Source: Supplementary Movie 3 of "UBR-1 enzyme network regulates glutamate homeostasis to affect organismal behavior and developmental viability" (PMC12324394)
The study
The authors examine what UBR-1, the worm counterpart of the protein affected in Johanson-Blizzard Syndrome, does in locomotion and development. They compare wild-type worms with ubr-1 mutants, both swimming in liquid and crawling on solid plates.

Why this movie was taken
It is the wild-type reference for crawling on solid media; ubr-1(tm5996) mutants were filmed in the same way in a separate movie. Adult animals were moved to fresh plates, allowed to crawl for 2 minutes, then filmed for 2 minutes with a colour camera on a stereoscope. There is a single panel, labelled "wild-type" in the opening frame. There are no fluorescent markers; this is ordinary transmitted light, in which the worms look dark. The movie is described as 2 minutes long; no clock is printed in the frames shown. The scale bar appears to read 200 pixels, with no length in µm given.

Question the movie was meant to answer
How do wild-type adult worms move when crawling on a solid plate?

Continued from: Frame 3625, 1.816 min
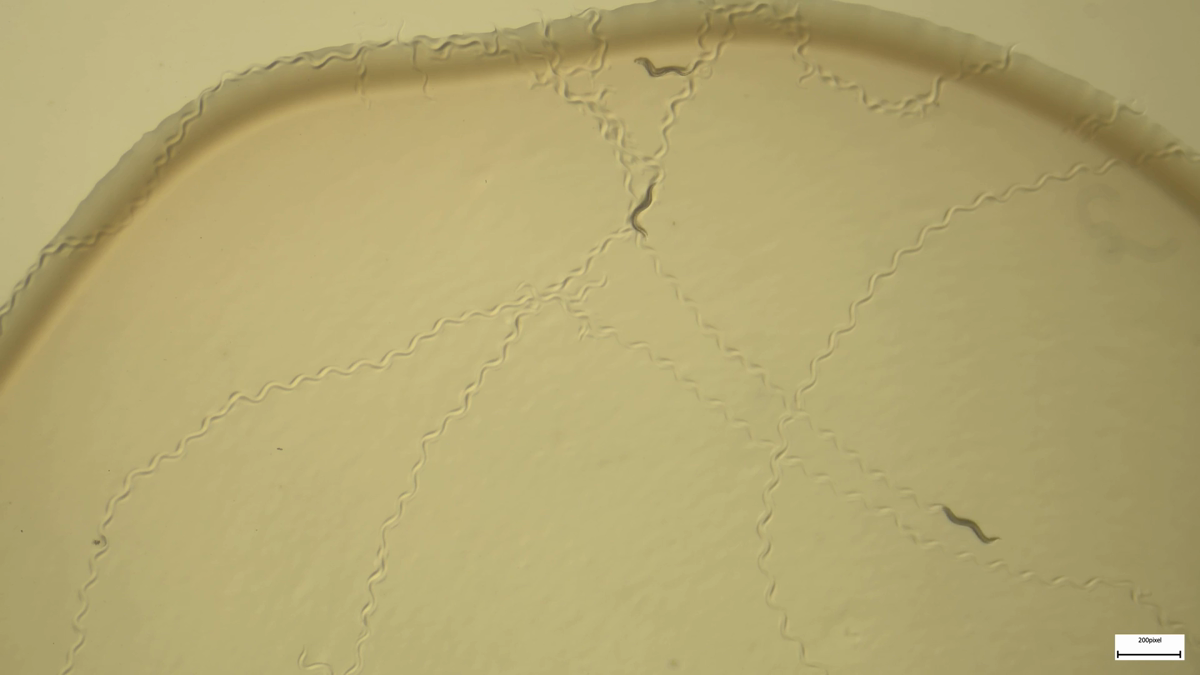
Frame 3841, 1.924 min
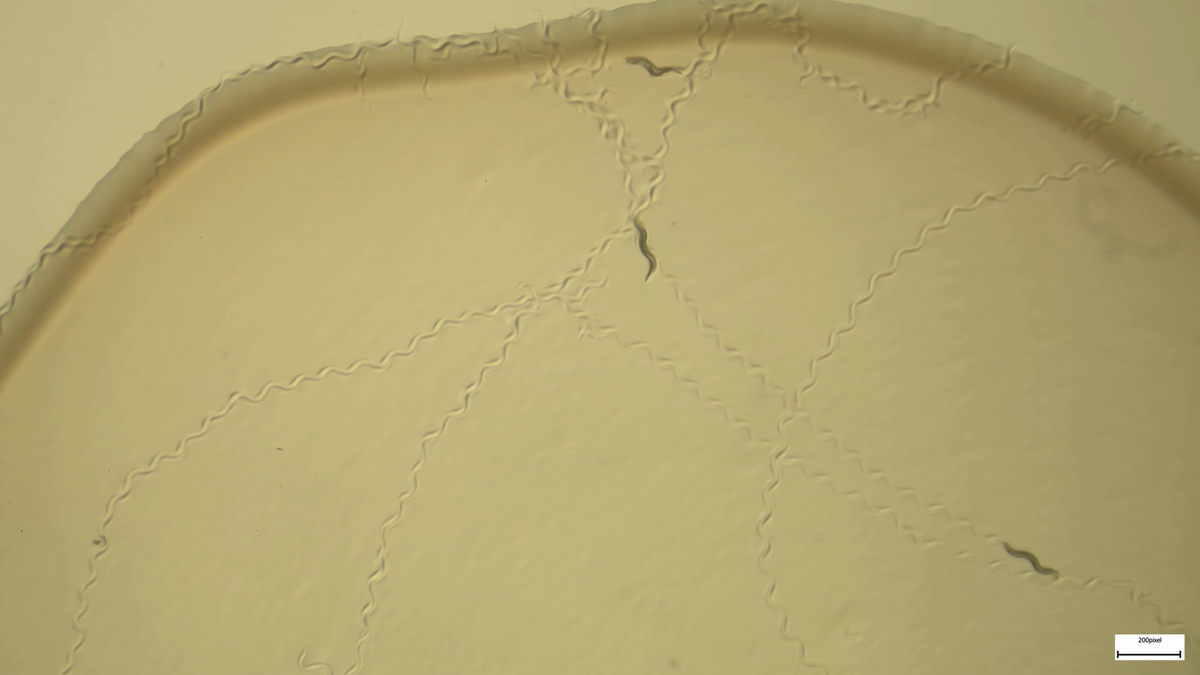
The neighbour left behind has moved from reorienting into forward travel: over 6.5 seconds it advances about half a body length, and its rear passes through the junction. It enters the branch the mover probably laid, so the route its leading tip bent toward last time was the one its body first followed. Bends are again being passed along the whole body, probably because B-type motor neuron drive now reaches the rear rather than only the head and neck. Its tip swings from side to side and in the last second bends away from the groove, so the track may guide it mechanically without capturing it; chemical trail following cannot be told apart here.

The mover keeps its pace, gaining about 0.9 length without reversing. Its leading tip takes roughly 2.7 seconds per swing, again about 0.4 length per cycle. Its path now converges on the older track; whether it will join is unclear.

The remaining rim worm only creeps, by about a fifth of a length, so its new course has not become a run.

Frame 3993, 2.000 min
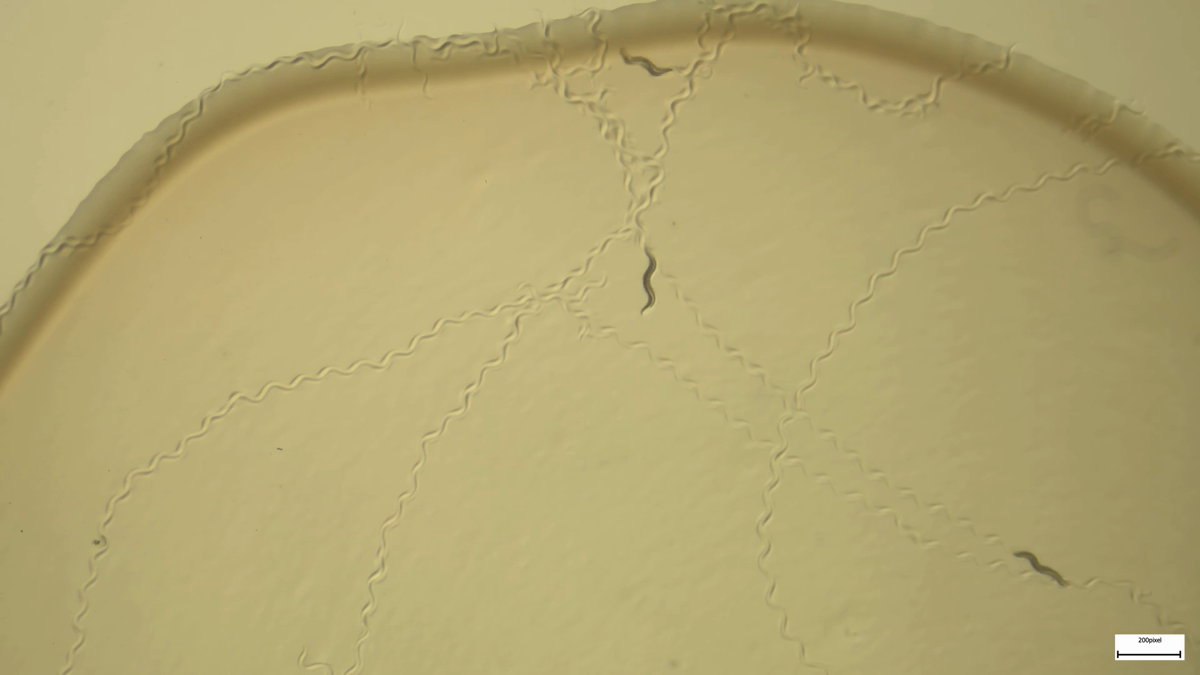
The long-running mover stops almost completely. It gains about a fifth of a body length in the first 2 seconds or so, then holds its wave nearly fixed on the gel with its leading tip close to the older track. Forward drive probably dips, as when the central worm paused. Any backing is too small to call a reversal, and since it had crossed other tracks freely, meeting this one may be coincidence.

The neighbour left behind keeps crawling, gaining about half a length in 4.6 seconds. Its leading tip takes roughly 3–4 seconds per swing, so bends are being passed along the whole body at a modest beat. It now heads away from the branch the mover probably laid, so my view that it took that branch holds only for the first stretch: head steering soon overrode the groove.

The rim worm creeps slightly and tilts one end outward. In this reference film, then, wild-type crawling combines long runs of regular bends with brief pauses and small redirections.

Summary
*C. elegans* crawls by passing alternating bends along its body, and gel friction turns them into thrust. From other work, B-type motor neurons drive forward waves, A-type drive reversals, and head and neck muscles steer. The central worm ran from about 0.1 to 0.95 min, with one brief hesitation near 0.57; it then stopped, backed about a tenth of a length near 0.98, turned sharply right and left view by 1.19. A second worm entered by 0.42 min, crossed the first's track around 0.6–0.66, curved steadily to the right through its run, and slowed gradually from about 0.9 and further on the rim from 1.19. One of two touching worms broke away at about 1.06 min and ran until it stopped near 1.96. Its neighbour hooked its front end, backed about a tenth of a length near 1.35, completed its turn by 1.82, and then crawled forward. The right rim worm reversed by about a fifth of a length near 0.8, bent sharply inward and slowly followed that bend across the rim. Rim worms otherwise mostly crept or re-bent, with occasional faster bouts. Forward drive therefore appears to fluctuate within each animal; the neurons themselves were not observed.

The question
Wild-type adults crawl mainly in forward runs of smooth, S-shaped waves, with little slip, broken by pauses, short reversals, gentle curves and sharper turns. Runners beat about once every 2–3.6 seconds and gain about 0.4 body length (measured along the body) per cycle, reaching a little over 0.2 lengths per second. The frames at 0.661 and 0.902 min show the posture and regular tracks best; 0.826–0.902 and 1.046 show a reversal followed by a turn, 1.427 a tiny reversal, and 1.186–1.816 a slow reorientation. The movie answers the question clearly for the general style of crawling, but only partly for rates: few worms run, heads are inferred and the three reversals are small. It cannot by itself show what UBR-1 does.

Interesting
First, distance per bend cycle stayed near 0.4 body length in all three runners while their rhythm varied almost twofold, so drive may set running speed mainly through beat frequency. Confidence is fairly high for steady running; the central worm gained less per bend around its hesitations, as near 0.66 min. Tracking midlines in many worms while imaging AVB activity would test it.

Second, rim worms were usually slower than those inside, and an arriving worm slowed as it crossed the rim, yet one moved quickly there at 0.184 min and another sped up at 1.427. Local food or oxygen may interact with arousal; drag is an alternative, and the crossing worm began slowing before it reached the rim. Confidence is low, since the rim's identity is uncertain. Bacteria-free ridges, controlled oxygen, and mutants lacking dopamine (*cat-2*) or serotonin (*tph-1*) could separate these.

Third, runners crossed grooves freely, while the turning neighbour followed them only partly. Head steering may override mechanical guidance, especially during strong forward drive. Confidence is moderate for free crossing, low for the dependence on drive. Worms could be offered artificial grooves without worm cues while AVB activity is imaged or manipulated.

